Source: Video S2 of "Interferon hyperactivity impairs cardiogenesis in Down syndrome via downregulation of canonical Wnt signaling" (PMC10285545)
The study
The authors differentiate human induced pluripotent stem cells (iPSCs) from healthy donors, and from people with Down syndrome (trisomy 21) and congenital heart defects (DS/CHD), into cardiac cells, and compare them. They also study a mouse model.

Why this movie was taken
It shows a culture of DS/CHD line D7 on day 13 after induction of cardiac differentiation, for comparison with control line C62 (Video S1). Cells grow as a monolayer on Matrigel; the standard protocol uses the GSK-3 inhibitor CHIR99021 (6 µM, day 0 to 1), then IWP2 (day 3 to 5). No drug rescue is stated for this movie. Single greyscale view, apparently transmitted light, with no fluorescent marker. The black brackets, central cross and numbers 3.3, 4 and 5 are a fixed overlay, not sample. The blurred, blocky first frame looks like video compression. Frame interval and scale are not given.

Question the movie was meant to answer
Do any parts of the culture move, and if so where, how often and how strongly?

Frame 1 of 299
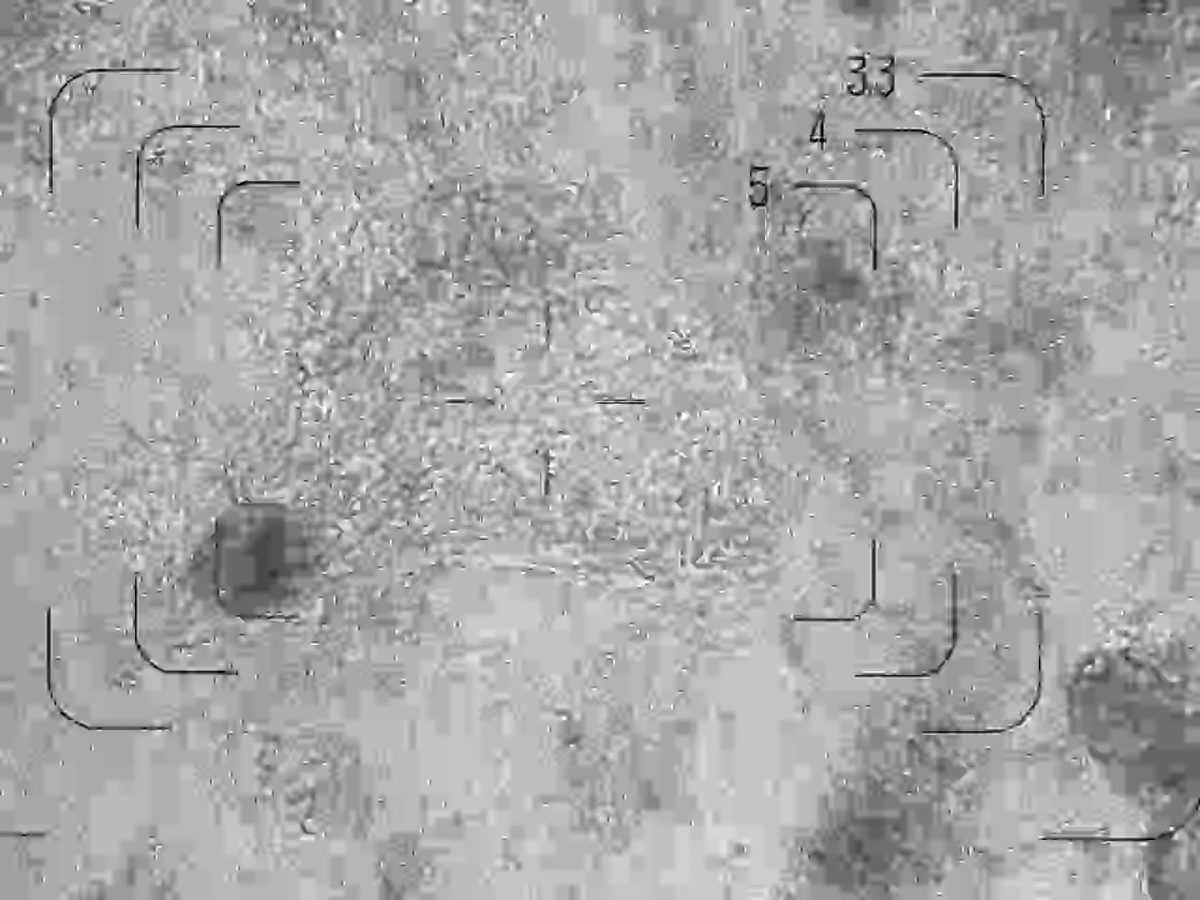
This culture is a sheet of human iPSC derivatives, trisomic for chromosome 21, that has been pushed toward heart muscle for 13 days. Inhibiting GSK-3 with CHIR99021 stabilises β-catenin and drives the cells toward mesoderm; IWP2 then blocks Wnt secretion, which lets cardiac progenitors form. In other iPSC lines under similar protocols, cardiomyocytes usually beat spontaneously by this age. Their membranes depolarise on their own, calcium enters and triggers further release from internal stores, and sarcomeres shorten. Gap junctions pass the excitation on, so connected cells pull together, while non-muscle neighbours are only tugged along. Movement therefore tests several things at once: whether enough cardiomyocytes formed, whether they assembled working sarcomeres, and whether they are coupled. A still culture would not by itself say which of these failed.

At the start, the cells form an uneven layer. A densely textured region fills the middle, and several darker masses, one beside its lower left edge and a larger one at the far lower right, are probably thicker, multilayered aggregates that block more light. Without a marker, neither can be called cardiac muscle. Compression has erased cell outlines in the smoother areas, so they may not be empty, and one frame cannot show whether anything contracts.

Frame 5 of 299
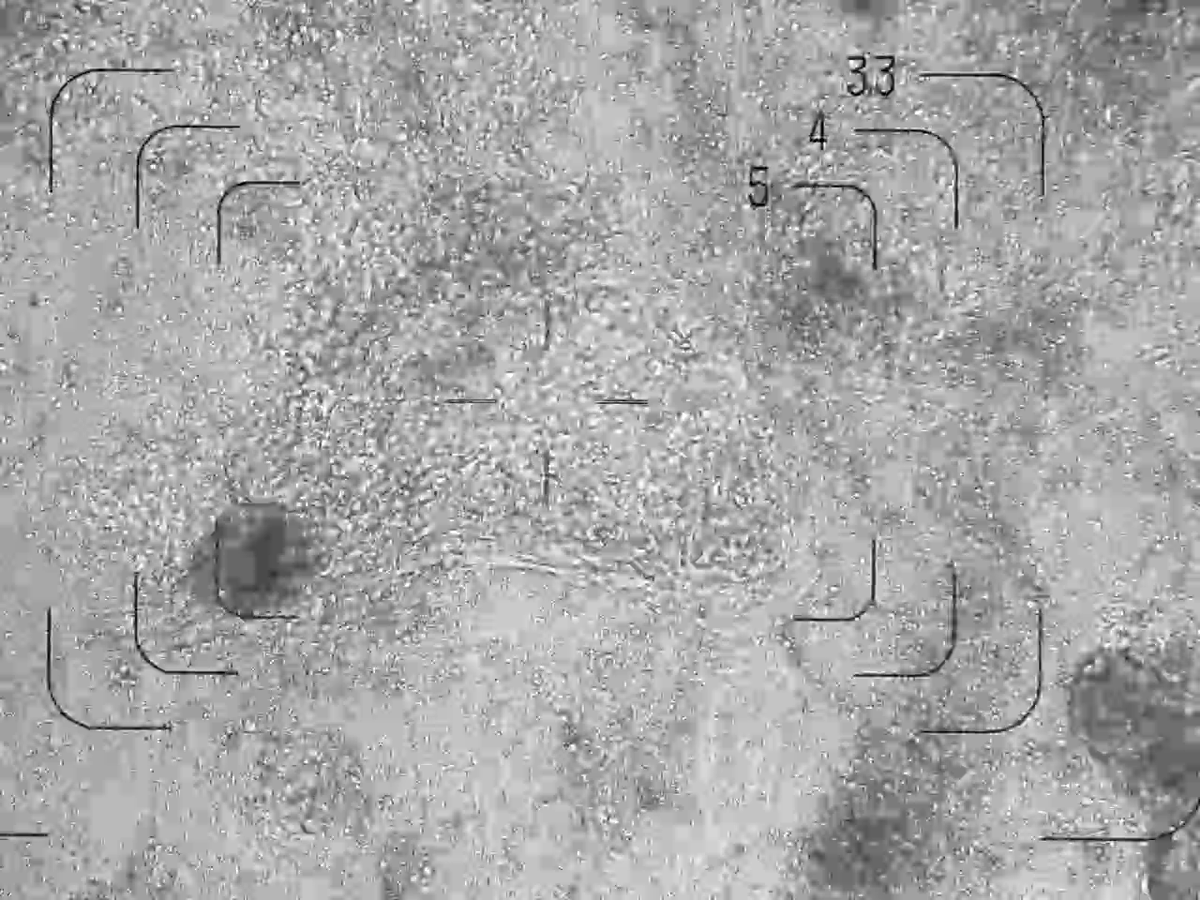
The culture shows no contraction over these five frames. The dark aggregate at the lower left of the dense region, the larger one at the far lower right and the curved ridge of cells along the dense region's lower border all keep their shape and place, and no neighbouring cells are tugged. The new graininess is the video gaining detail, not cells becoming active.

That detail brings out fine texture across much of what looked smooth, which supports the earlier caution that those areas are not empty: the layer is probably close to continuous, so a shortening patch should visibly drag its surroundings.

Stillness this brief is weak evidence. Beating cardiomyocytes relax between contractions while calcium is pumped back into stores and out of the cell, and in young iPSC-derived muscle that pause can last a second or more. With the frame interval unknown, these cells could be between beats, or not beating at all.

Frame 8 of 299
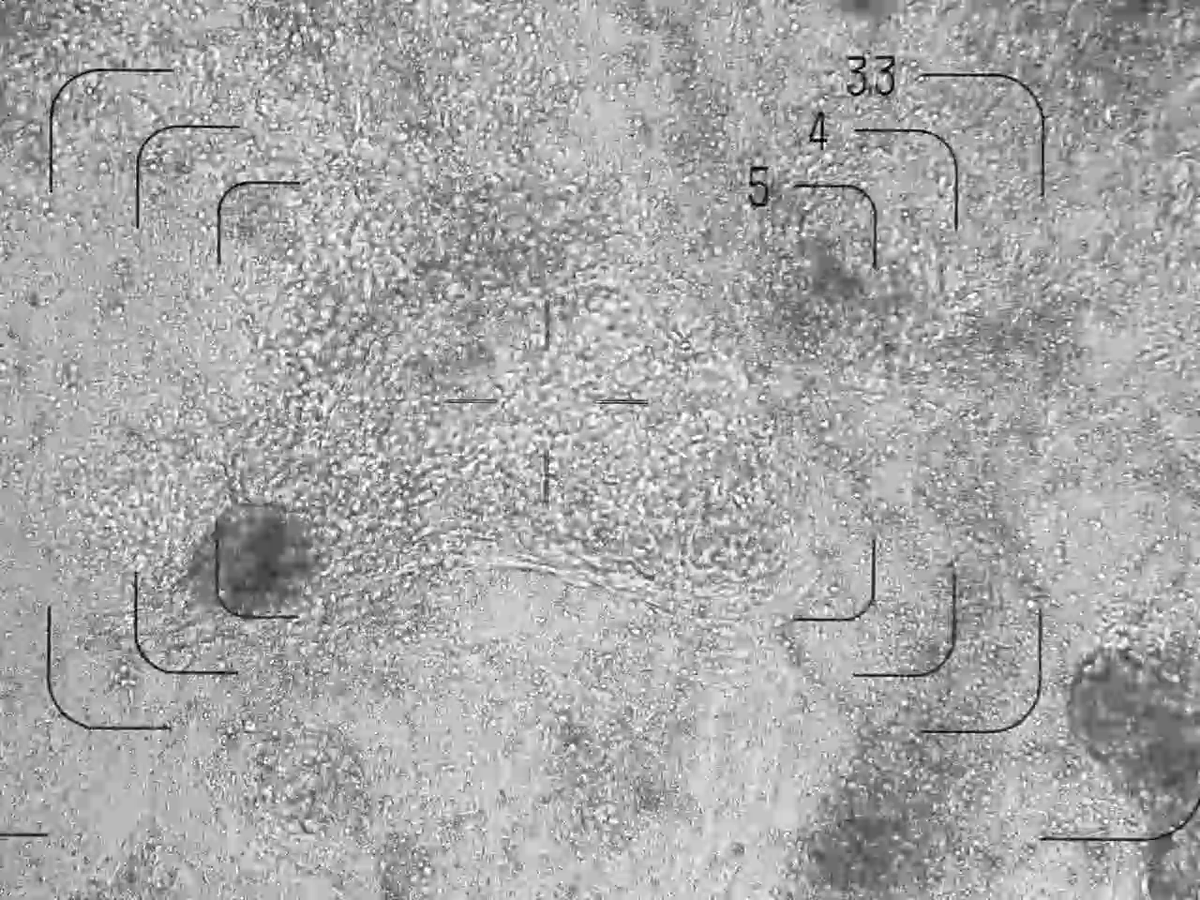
The culture still shows no beat. The dark aggregate, the curved ridge and the cells between them hold their positions through these frames, and the only change is sharper compression detail, most obvious around the aggregate. Fine texture now fills more of the once-smooth areas, which strengthens the reading of a nearly continuous layer.

The clearer view shows the ridge as several fine, nearly parallel strands along the lower edge of the dense region, with streaked texture between it and the aggregate. These are probably elongated cells or matrix drawn into line by steady tension. In other cultures, fibroblast-like cells generate such tension with non-muscle myosin, over minutes to hours, so alignment alone is not evidence of cardiac muscle. Sarcomeres would instead shorten and relax quickly and repeatedly. If cells here do beat, these strands should make a good mechanical readout, because a pull at either end would probably bend or shift them.

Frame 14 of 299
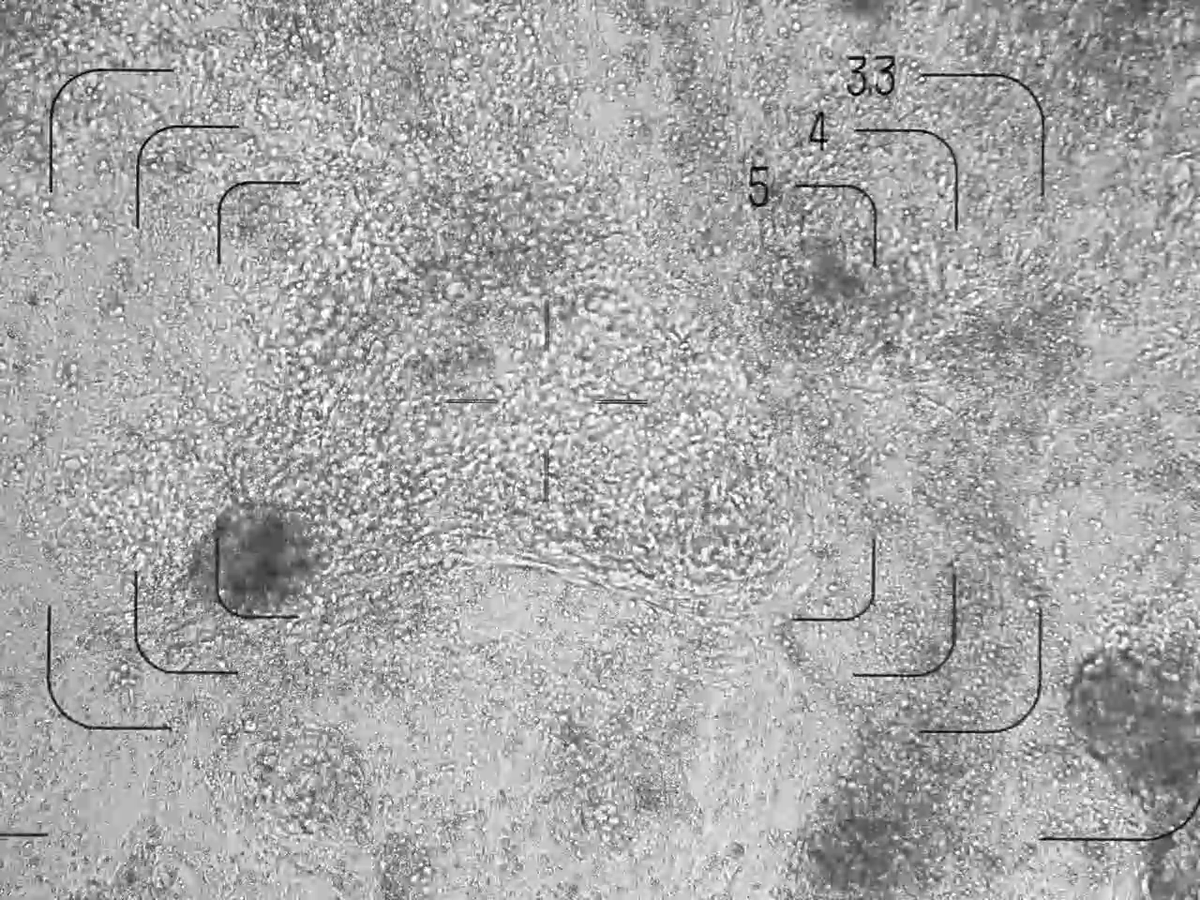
The culture makes its first visible beat, so this field does contain working heart muscle. From about frame 10, cells just below the dark patch beyond the dense region's upper right are pulled toward that patch, the ridge strands are drawn up into the dense region, and cells in the dense region's right half move toward its middle. By frame 14 the pull has reached about three-quarters of its full size. Neighbours move together while the bottom of the field stays still, so this is not whole-field drift or the video gaining detail.

The quick start fits depolarisation, calcium release and sarcomere shortening. The movement is small, at most roughly a fifth of a rounded cell's width, which makes it easy to miss. Much of it may be passive: cells and matrix in the ridge are probably dragged by muscle inside the dense region. Several separated areas start almost together, which suggests one excitation reaching all of them.

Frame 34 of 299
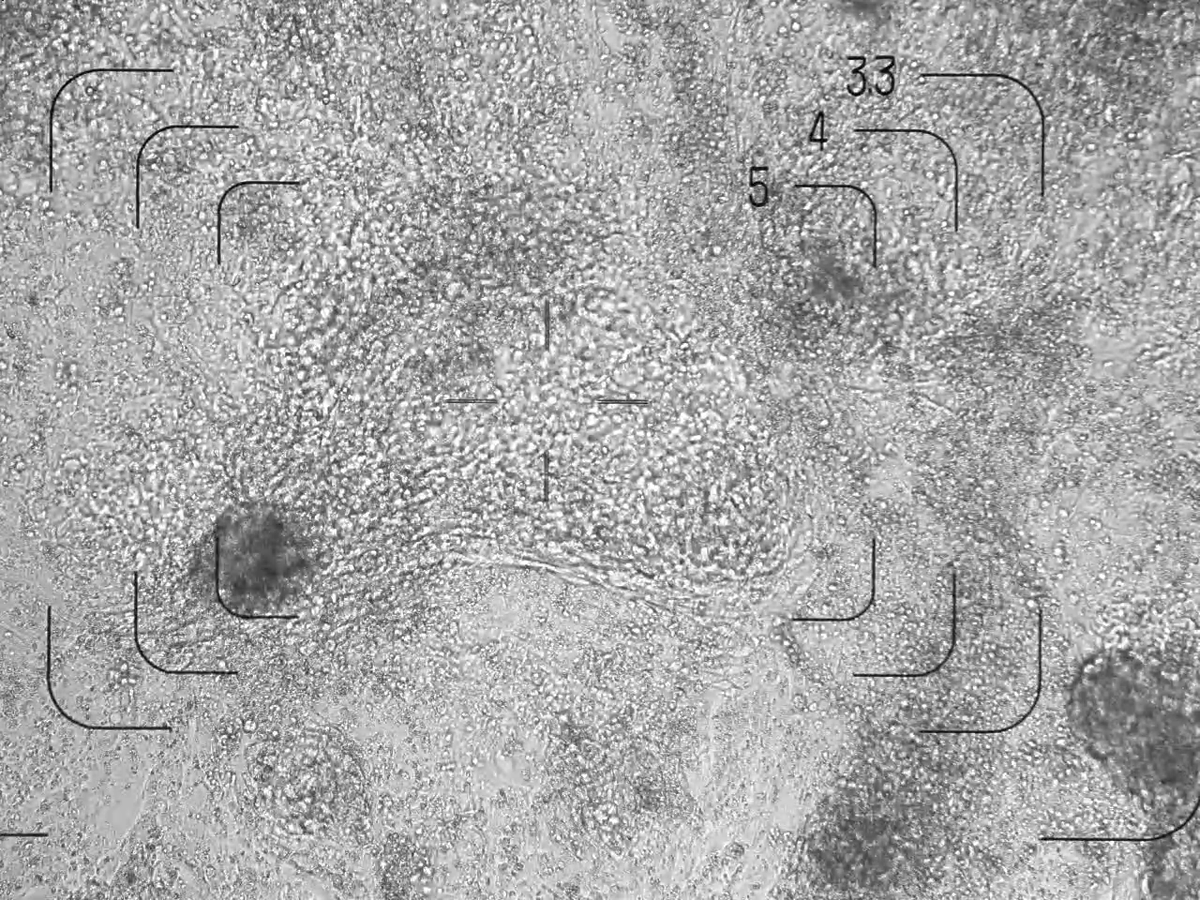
The heart muscle finishes shortening and then holds its contraction. By about frame 20 the ridge strands, the right half of the dense region and the cells below the upper right dark patch are near their furthest inward positions, and they stay there until almost frame 34. The lower left aggregate is also carried up and toward the dense region, moving as one body with the crowded cells around it, so it is probably pulled rather than a strong source of force.

A held contraction can look like stillness when only its two ends are compared. In cardiomyocytes, shortening lasts while cytosolic calcium stays high, so a long plateau probably reflects a long action potential or slow calcium removal, though nothing here reports either. Near frame 34 the cells below the upper right patch begin to slip back, the first sign of relaxation. The bottom of the field, including the rounded group below the lower left aggregate, does not move with this beat.

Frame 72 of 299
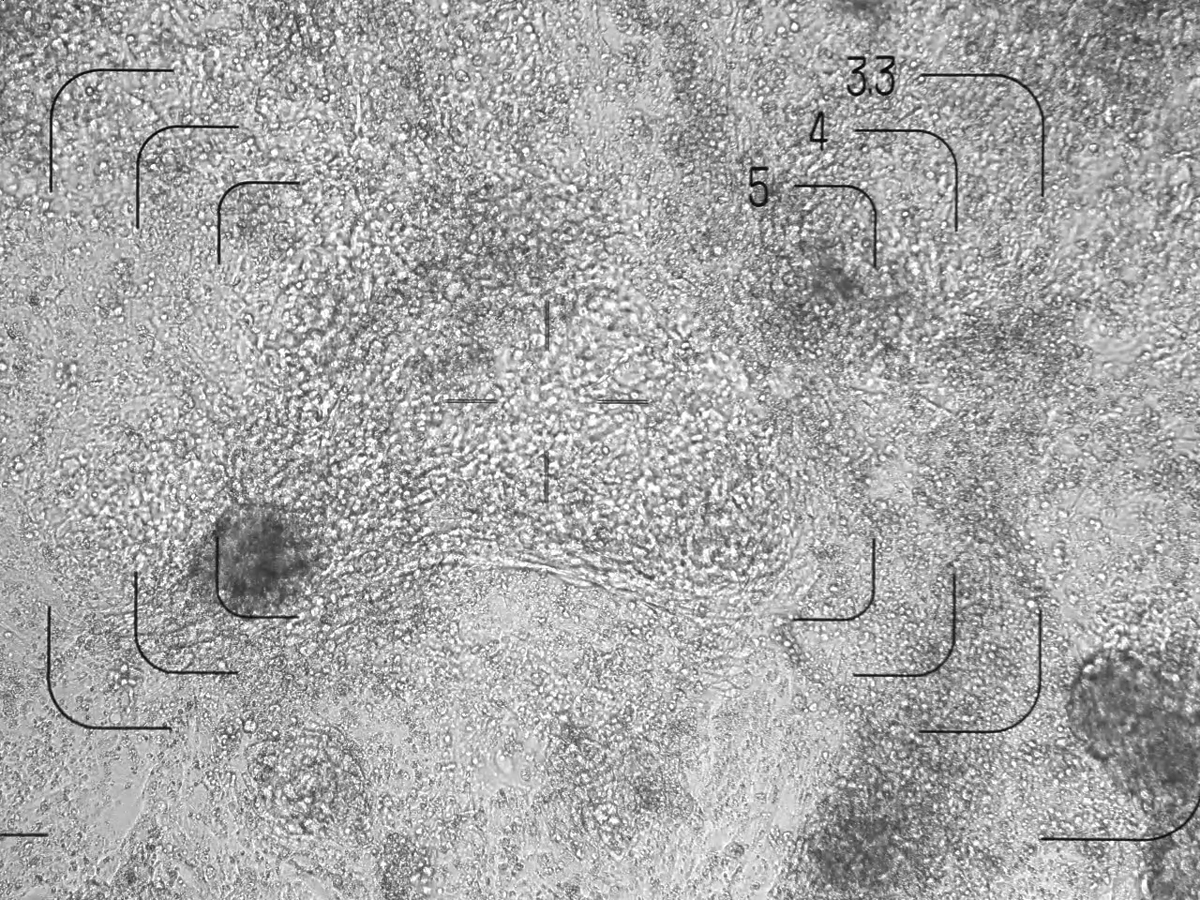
The heart muscle relaxes and then rests. The dense region, the ridge strands and the cells below the upper right dark patch slide back to their earlier places, half of the way by about frame 39, and most of the rest follows slowly over the next twenty frames. Both large aggregates return with them. From about frame 60 the culture is at rest.

This completes one beat: a contraction of about 27 frames from half-shortened to half-relaxed, then a pause. Relaxation is slower than shortening, as expected if calcium is released in a burst but must be pumped back into stores and out of the cell, while stretched matrix and neighbours pull the tissue back. The cells below the upper right patch, among the first to pull, are also the first to let go. A return to the same places shows that the tug was elastic and left no lasting rearrangement of the layer.

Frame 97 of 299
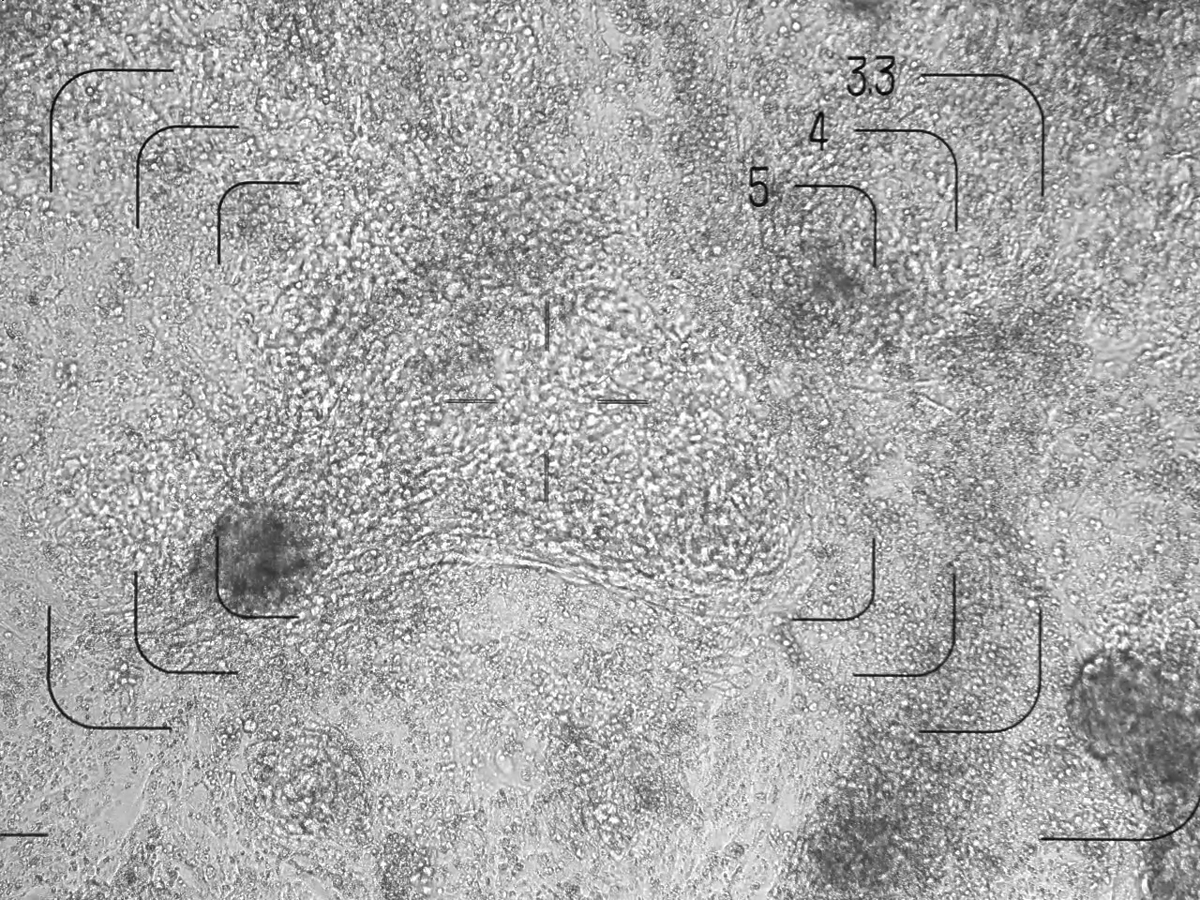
The culture beats a second time. Shortening starts at about frame 80 and is nearly complete within five or six frames: the ridge is drawn into the dense region, the dense region's right half moves toward its middle, and cells below the upper right dark patch are pulled up into it, all in the same directions as before. The first beat began near frame 10, so the interval is about 70 frames. If this is ordinary video rate, a guess, that is a beat every 2.3 seconds.

The cells by the upper right patch lead and the left side follows one to two frames later. This suggests excitation spreading across the layer from a pacemaker on or beyond that side, although slow force build-up on the left could look similar. The strip between the patch and the dense region is stretched as both sides shorten, so it is probably passive. From about frame 89 a mottled clump in the thinner layer below the ridge also begins to tighten, later than the rest.

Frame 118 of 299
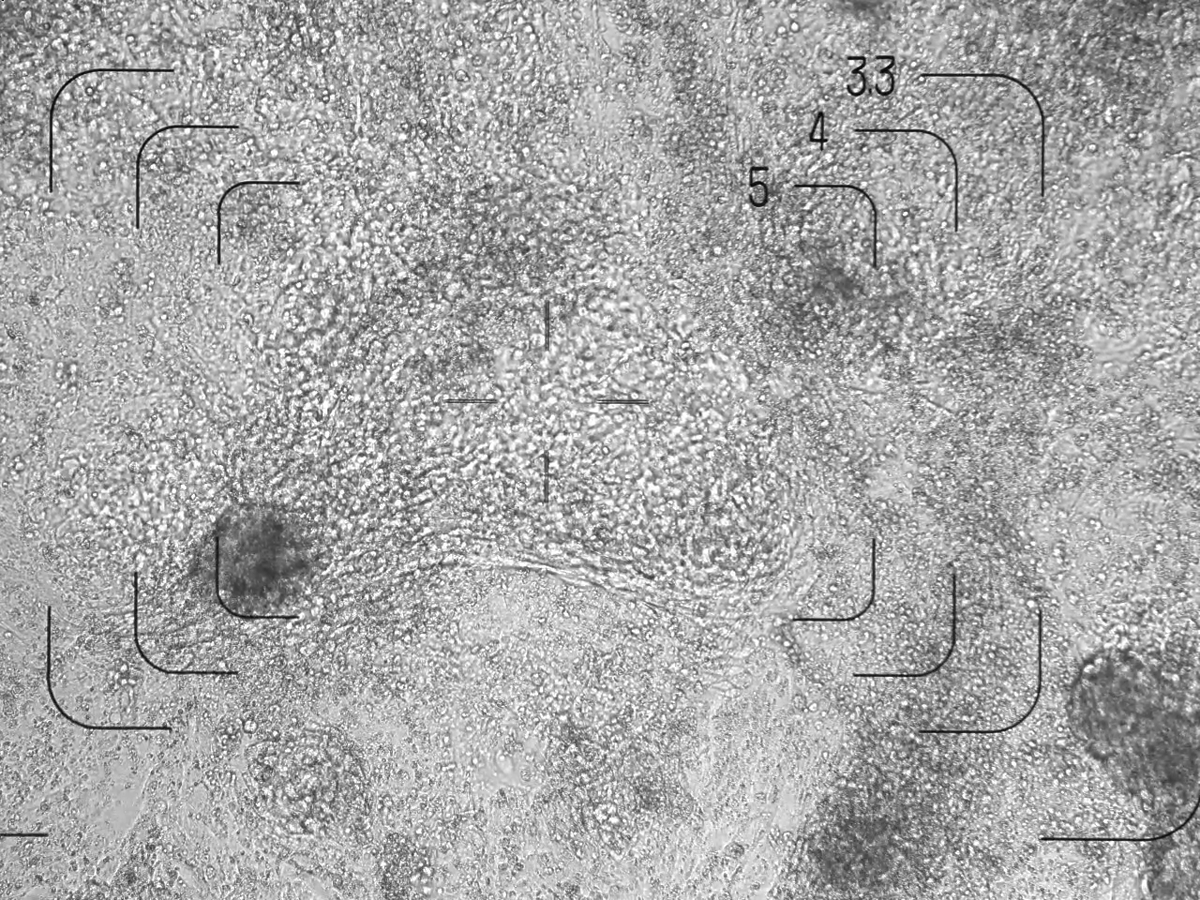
The main muscle lets go of its second beat while two other patches are contracted. The dense region, ridge and upper right cells slip back at about frames 106 to 110, after a contraction of about 27 frames, and the upper right side again relaxes a few frames before the dense region. The middle and upper dark part of the dense region moves least, probably because muscle on different sides pulls toward it and the pulls balance.

The rounded, whorl-like group below the lower left aggregate, still until now, tightens abruptly at about frame 101 and stays tight. Its cells shift together by roughly a tenth of a cell width, with the surrounding thinner layer unmoved. The mottled clump below the ridge also stays contracted as the main muscle relaxes. Abrupt, held and local movement fits small groups of cardiomyocytes, though there is no marker. Their different timing suggests that they are weakly coupled, or not coupled, to the main muscle.

